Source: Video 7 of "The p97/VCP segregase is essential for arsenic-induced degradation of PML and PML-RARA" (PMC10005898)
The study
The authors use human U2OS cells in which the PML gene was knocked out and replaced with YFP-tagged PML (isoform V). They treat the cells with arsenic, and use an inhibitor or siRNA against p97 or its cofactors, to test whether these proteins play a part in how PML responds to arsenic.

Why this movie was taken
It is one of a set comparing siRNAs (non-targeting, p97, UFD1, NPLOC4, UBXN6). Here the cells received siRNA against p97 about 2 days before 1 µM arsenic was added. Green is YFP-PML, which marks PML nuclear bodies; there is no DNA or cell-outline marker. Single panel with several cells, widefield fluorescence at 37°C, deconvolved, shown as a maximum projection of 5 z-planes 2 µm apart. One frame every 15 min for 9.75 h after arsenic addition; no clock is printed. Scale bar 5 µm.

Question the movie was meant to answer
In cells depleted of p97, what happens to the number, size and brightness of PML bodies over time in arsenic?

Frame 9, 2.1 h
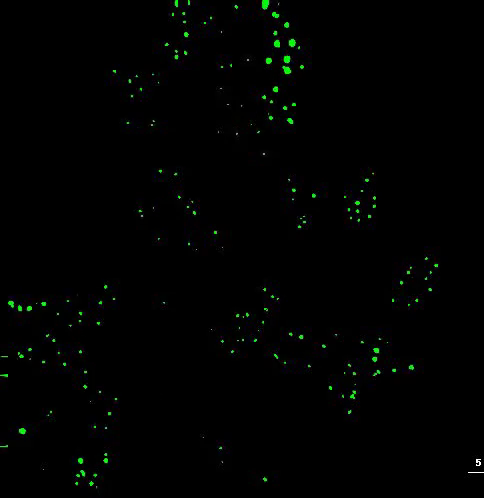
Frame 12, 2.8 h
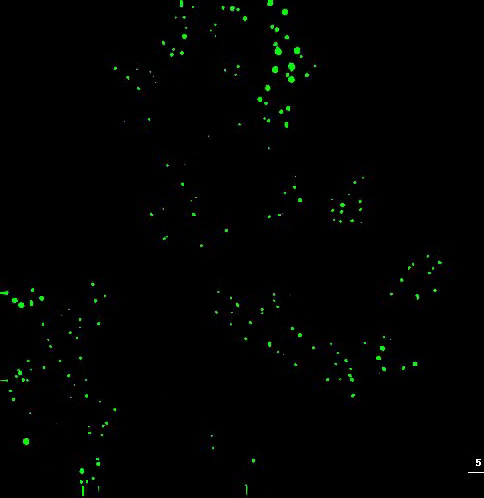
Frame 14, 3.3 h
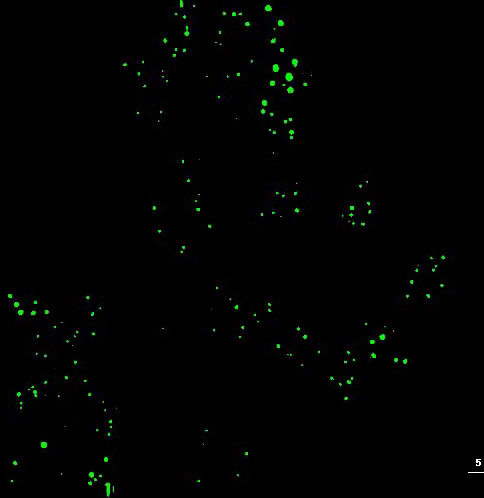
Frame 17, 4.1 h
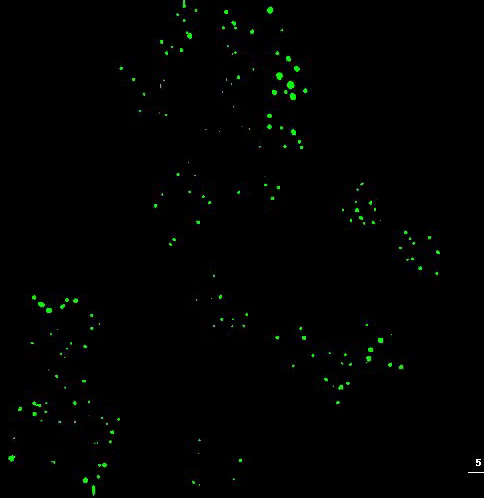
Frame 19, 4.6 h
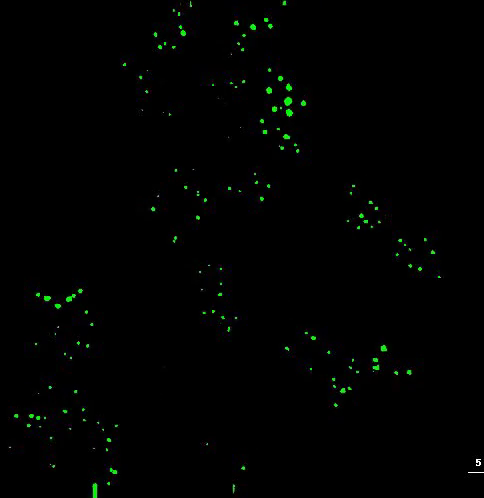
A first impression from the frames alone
One nucleus goes from many small PML bodies to a single dominant body with one or two tiny neighbours. Seen: this nucleus stays in view. It starts with about six or seven small, similar foci. It thins to three in a line by about 6.2 h and keeps that graded row, with one end body enlarging and the others shrinking to specks, to 9.8 h. The neighbouring elongated nucleus also ends with one body clearly larger than the rest. Established: in arsenic PML is multimerised and SUMO-modified, and p97 is proposed to extract ubiquitinated PML. Inference: when extraction is impaired, bodies in one nucleus may compete for PML so that one wins, or residual p97 may empty bodies below a critical size while a large one keeps recruiting. A within-nucleus winner goes beyond simple retention and would not appear in a mean body count. The nucleus may also have turned edge-on, hiding some bodies.

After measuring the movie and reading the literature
One PML body outgrows fading neighbours in arsenic
In one of two p97-depleted nuclei followed under arsenic, the brightest of eight PML spots more than doubled over ten hours while most others faded without visibly merging into it; one control nucleus with normal p97 showed a milder, partly reversed version, so the cause is untested and p97 loss is not shown to be needed.

Arsenic makes cells destroy PML, the protein that builds PML nuclear bodies, and p97 is needed for efficient destruction. The first reader saw one p97-depleted nucleus pass from several similar bodies to one dominant body and suggested that blocked extraction lets bodies compete.

First, what is missing. Movement of PML between bodies was not tested. There is no DNA marker, planes are 2 um apart, and no untreated nucleus was tracked. A pooled test in six movies found no tendency for larger bodies to grow faster.

The central event is real in one of the two nuclei named. It begins with eight bodies and ends with three. The largest rises from about 2,800 to 6,400-7,100 units, while all others together fall from about 12,800 to 2,400; its share goes from 18% to about 75%. It was narrowly the brightest at the start. Its nearest neighbour stays at least 8 pixels away and survives, so no fusion is visible. Contrary to the first description, that neighbour does not become a speck. The elongated nucleus does not repeat the event: it ends with two comparable, nearly touching bodies and almost unchanged total, which looks like clustering or fusion.

PML is not conserved in the first nucleus: the total falls to 56%, near the paper's average for p97 siRNA (Fig. 5C). Most PML lost from small bodies did not end in the large one.

Normal p97 does not abolish the pattern. One non-targeting nucleus in arsenic, chosen because it looked similar, has a largest body that gains 43% by 6.4 h and ends 11% above its start, while its neighbours lose more than half. Group statistics are only suggestive: groups with one body more than twice the next become commoner in all four siRNA movies with arsenic, but also slightly in untreated cells; the median first-to-second ratio with p97 siRNA hardly changes; and arsenic plus p97 inhibitor shows no rise. With one movie per condition this does not establish arsenic as the cause. It does argue against a requirement for p97 loss. The larger gain in the p97-depleted nucleus could still reflect p97, but one nucleus cannot show it.

The paper already plots fewer bodies and, with p97 siRNA, larger mean size (Fig. S4B-C), and shows large bright bodies at 24 h (Fig. 5B). What remains is a small detail in one nucleus, echoed in part in one control nucleus: the largest body can gain while neighbours fade. Whether that is transfer, uneven loss or sampling needs unsaturated full-depth stacks and photoconversion.

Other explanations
1. Nucleus turning or bodies leaving the sampled planes, about 20%. For: planes 2 um apart, flickering specks, the last three bodies becoming collinear. Against: spacing of the trio's ends stays about 29-30 px at frames 20, 30 and 40, and turning does not by itself add signal to the largest body. Not excluded for the right-hand bodies; a DNA marker would be needed.
2. Independent loss at similar rates, small bodies vanishing first, with the apparent gain from focus or display, about 15%. For: null size-growth test, large scatter. Against: the gain holds over frames 30-40 (5,038-7,540 against about 2,900 at the start).
3. Fusion, about 10% for A. Against: no neighbour within 8 px in any frame, though a merger between frames is possible. In B it is the likelier cause. Fusion was not measured in the non-targeting nucleus.
4. Competition that requires impaired p97, about 5%. Against: one non-targeting nucleus shows a milder form, and p97 inhibitor + arsenic shows no group rise. For: growth was larger in A (2.3-fold) than in that nucleus (1.4-fold peak); with one nucleus each, p97 may still modify the size of the effect.

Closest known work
Nearest: PMC10005898 (source, opened): same movie set; fewer, larger bodies on average with p97 siRNA. Left as new: only the within-nucleus detail, in one nucleus, that the largest body gained while neighbours faded.
PMC12002637 (opened by search words): same lab, YFP-PML-V in 1 uM arsenic; count falls more than fourfold, mean size unchanged; no single-body winner in the passages read.
PMC3889398 (opened by search words): EYFP-PML isoforms in arsenic; early rise in body number and SUMO; no dominance in the passages read.
PMC2854101 (opened by search words): slow exchange of PML V, a possible route for transfer; no competition between bodies in the passages read.
PMC8198325 (opened by search words): liquid-like bodies that exchange contents; no arsenic coarsening in the passages read.
A search for PML-body ripening returned nothing on PML bodies.

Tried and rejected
Went against the reading:
- Size-dependent growth: no significant relation in any of 6 movies: sip97 rho 0.05 (p 0.72), non-targeting + arsenic 0.02 (p 0.92), siUFD1 0.20 (p 0.16), siNPLOC4 -0.11 (p 0.26), untreated -0.19 (p 0.07), arsenic + CB-5083 -0.03 (p 0.85). In non-targeting + arsenic the largest class tends to shrink (-0.11 per h, 4 windows) and the smallest to grow (+0.14, 7 windows), intervals crossing zero. Few tracks qualify (23-74 per movie) and linking is uncertain.
- Elongated nucleus as a second winner: rejected.
- Median first/second ratio in sip97 nearly flat; >2x fraction also rises untreated; siNPLOC4 max/median falls.
Not relied on: field-level Gini (sip97 0.40 to 0.43, non-targeting + arsenic 0.34 to 0.45, siUFD1 0.32 to 0.43, siNPLOC4 0.35 to 0.39, untreated 0.30 to 0.34, arsenic + CB-5083 0.36 to 0.30), which mixes differences between cells. Spot clusters in a check are not verified nuclei.
Not opened: Videos 1, 2, 3 and 10 (limit of five).

